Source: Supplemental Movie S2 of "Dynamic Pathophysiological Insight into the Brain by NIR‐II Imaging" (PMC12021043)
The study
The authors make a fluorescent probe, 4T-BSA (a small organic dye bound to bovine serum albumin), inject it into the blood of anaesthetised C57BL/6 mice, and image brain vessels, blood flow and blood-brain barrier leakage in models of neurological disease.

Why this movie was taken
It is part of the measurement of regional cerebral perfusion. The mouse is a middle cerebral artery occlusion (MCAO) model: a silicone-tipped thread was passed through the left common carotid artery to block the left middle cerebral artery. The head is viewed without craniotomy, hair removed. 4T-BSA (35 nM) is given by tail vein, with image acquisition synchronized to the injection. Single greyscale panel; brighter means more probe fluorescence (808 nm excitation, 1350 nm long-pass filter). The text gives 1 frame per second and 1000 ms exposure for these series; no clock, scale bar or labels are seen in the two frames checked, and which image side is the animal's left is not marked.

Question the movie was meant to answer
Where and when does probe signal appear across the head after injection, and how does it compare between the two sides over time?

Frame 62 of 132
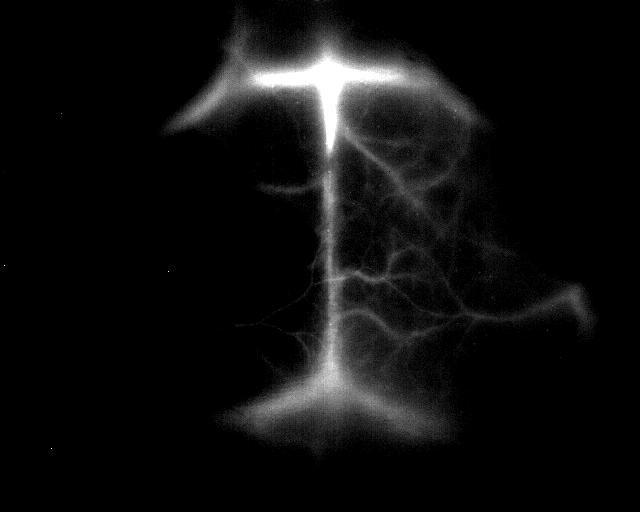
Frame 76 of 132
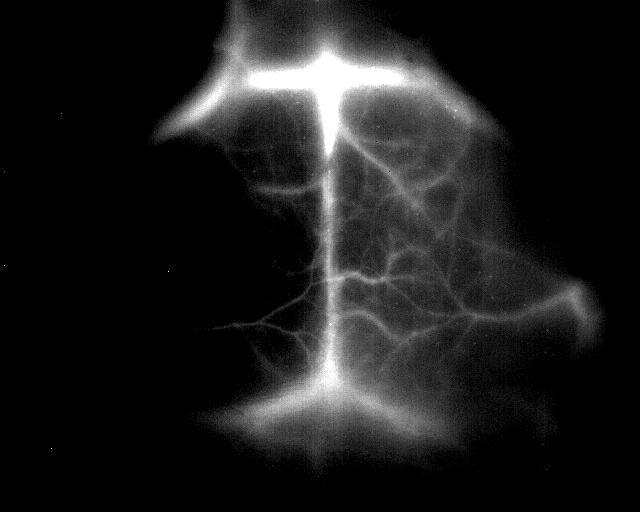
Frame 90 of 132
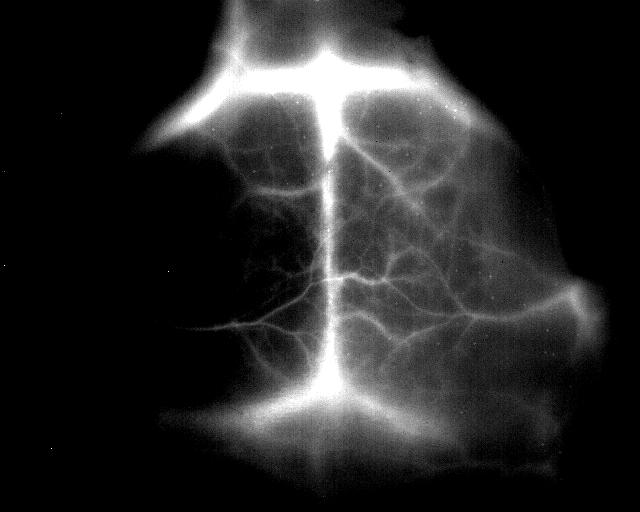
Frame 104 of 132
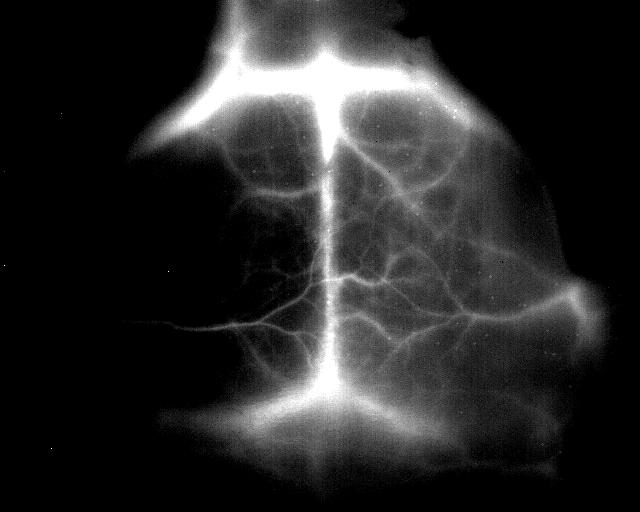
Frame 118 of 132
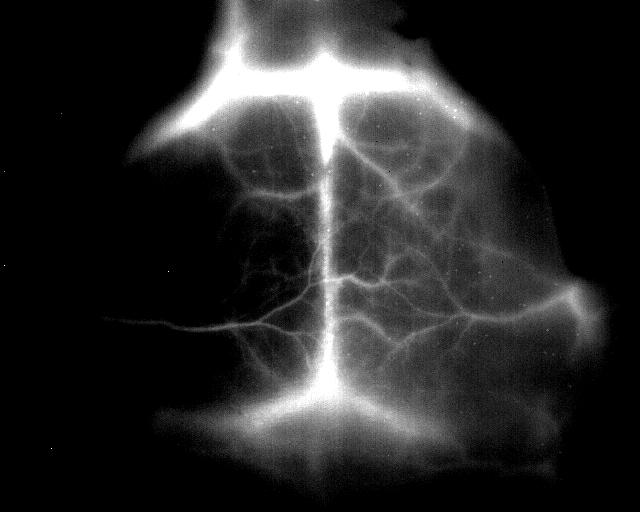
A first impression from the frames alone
A filling front creeps outward along one vessel, slows and nearly stops. Seen: the visible outer tip of this vessel moves steadily laterally from about frame 62 to 118, then barely advances to frame 132. The opposite hemisphere and the nearby haze are level after about frame 86. Known: open pial vessels normally carry blood far faster than a front that takes tens of seconds to cross part of one hemisphere. Inference: labelled plasma may be entering a nearly stagnant column, by very slow flow, to-and-fro mixing or dispersion, and may stop where it meets trapped unlabelled blood or a closed segment. The late pause argues against a simple rise in dose. A deeper outer segment crossing the display threshold could still mimic part of it.

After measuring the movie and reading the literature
Tracer creeps slowly outward along a stroke-side vessel
In one mouse with a blocked brain artery, injected dye moves outward along one surface vessel on the poorly supplied side over about 50 movie frames, each stretch lighting up later than the last, while the matching vessel on the healthy side lights up almost all at once.

Limits first: this is one vessel in one mouse. The files hold no sham, second MCAO movie, line scan or raw frames, so cause, vessel type and repeatability are untested, and the 'nearly stops' part came out mostly against the first reader.

After blockage of the left middle cerebral artery the left hemisphere stays mostly dark, but one rostral vessel lights from the midline outwards. It is a travelling delay, not just a dim vessel crossing the display threshold. Across 12 lateral segments the half-rise time moves from frame 83 to 125, later in 10 of 11 steps, and 12 of 12 still rise when 0 of 15 segments of the matching right vessel do; those reach half rise at frames 66-77. Raising the black level on the right vessel until it is as faint as the left tip delays it only to frame 88. So clipping can add about ten frames but cannot make the front. Equally dim right pixels are also early, and delay plus broadening fits the lateral curves better than a shared time course. The vessel itself barely moves.

The slowing is weaker. Only the faintest contours (3 of 8 thresholds) fall to about 0.5 px/frame after frame 118; two slow partly and three keep going. Levels near the tip still climb in the final frame, and onset speed does not fall steadily. The tip halts near a compression-block edge in a black-clipped file, so the pause may be optical (inference).

The left margin is late overall, but creeping is not universal: of five other left vessels traced, two fill in order, two are not delayed and one has no consistent order. One branch fills late where it meets the earlier main vessel, which a one-way front does not explain.

The best reading is slow delivery of plasma from the medial side, perhaps by collaterals. Slow, retrograde collateral flow after MCA occlusion is established. A vein draining outward with little input, or a to-and-fro column, would look the same; the source schematic places an inferior cerebral vein laterally. With a borrowed scale and the stated frame rate the speed is about 40-60 um/s, an inference.

The nearest known result is the source paper itself: its Fig. 4b stills show such a vessel lengthening, uncommented, and Fig. 5e plots a much slower advance in a small branch. Figs 1, 3 and 6 do not add filling data, and Fig. S9 could not be seen. What is left is the ordered timing against the contralateral vessel. Raw frames with line scans, continued to the lateral junction, would settle it.

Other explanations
1. Display threshold alone (under 5% for the whole effect): the raised-black mimic on the right never exceeds frame 88, against 125 on the left; right level flat. It does add up to about 10 frames where signal is weak.

2. Movement, focus or laser change (under 3%): left-vessel movement 0.6 px or less late on; a common brightening near frames 74-80 is shared by both sides and cannot order points. Drift may distort the small branches and x~222 (inference).

3. A vein, not an artery (about 45%, within slow transport): the source schematic draws an inferior cerebral vein laterally and the sinus fills first. Labelled blood from the perfused medial strip draining outward with little MCA input gives the same front. Not separable.

4. To-and-fro mixing into a nearly stagnant or blocked column (about 15-20%): broad front, sharp end at x~95 and the odd timing at the lower branch fit. Continued rise, and a similar vessel filled to the lateral junction at 40 s in Fig. 4b (possibly another mouse), argue against a permanent block.

5. For the tip pause only: vessel dips under thicker tissue, or compression blocks remove faint signal at x=96 (about 60%): residual noise ends at a block edge. Inference, untested.

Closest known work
Nearest: PMC12021043 (source, opened in passages and figures): same model, similar vessel lengthening in Fig. 4b, and a perfusion distance that rises then levels off in Fig. 5e. Differs: 5e is a small branch, roughly 100 times slower; no point-by-point onset or contralateral test.

PMC4772465 (opened, passages): review; anastomoses give residual retrograde flow beyond an occlusion, and slow retrograde collateral flow underlies vascular hyperintensity on MRI. Same principle, no tracked front.

PMC11526934 (opened, passages): mouse MCAO, reversed MCA-branch flow with velocity falling away from the anastomosis; diabetic mice also show slower veins. Line scans, no tracer front.

PMC7067739 (opened, passages): rat distal MCAO, reversed collateral flow, near-baseline speed in young rats, declining in aged.

PMC6735390 (opened, passages): NIR-II image after MCAO with missing vessels; no filling dynamics.

PMC4906285 (abstract only): patients, collateral filling velocity as contrast delay.

PMC5026222: recalled, could not be opened; a lead only.

Left as new: ordered segment-by-segment timing in one ischaemic-side vessel against its contralateral match.

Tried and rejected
Shared-curve-plus-offset model for the lateral left vessel. Raised-black mimic on the right vessel: delays only to frame 88. Drift. Duplicate frames (none). Matched-brightness right pixels. General slowing with distance (not found). A claim that all left vessels creep: rejected, 2 of 5 others do. Movie S3 as control: no sequential filling, but a display step. Exact um/s: no clock or scale in the movie. Fig. S9 picture unavailable. Searches on venous stagnation, dye fronts and to-and-fro flow gave no closer paper.

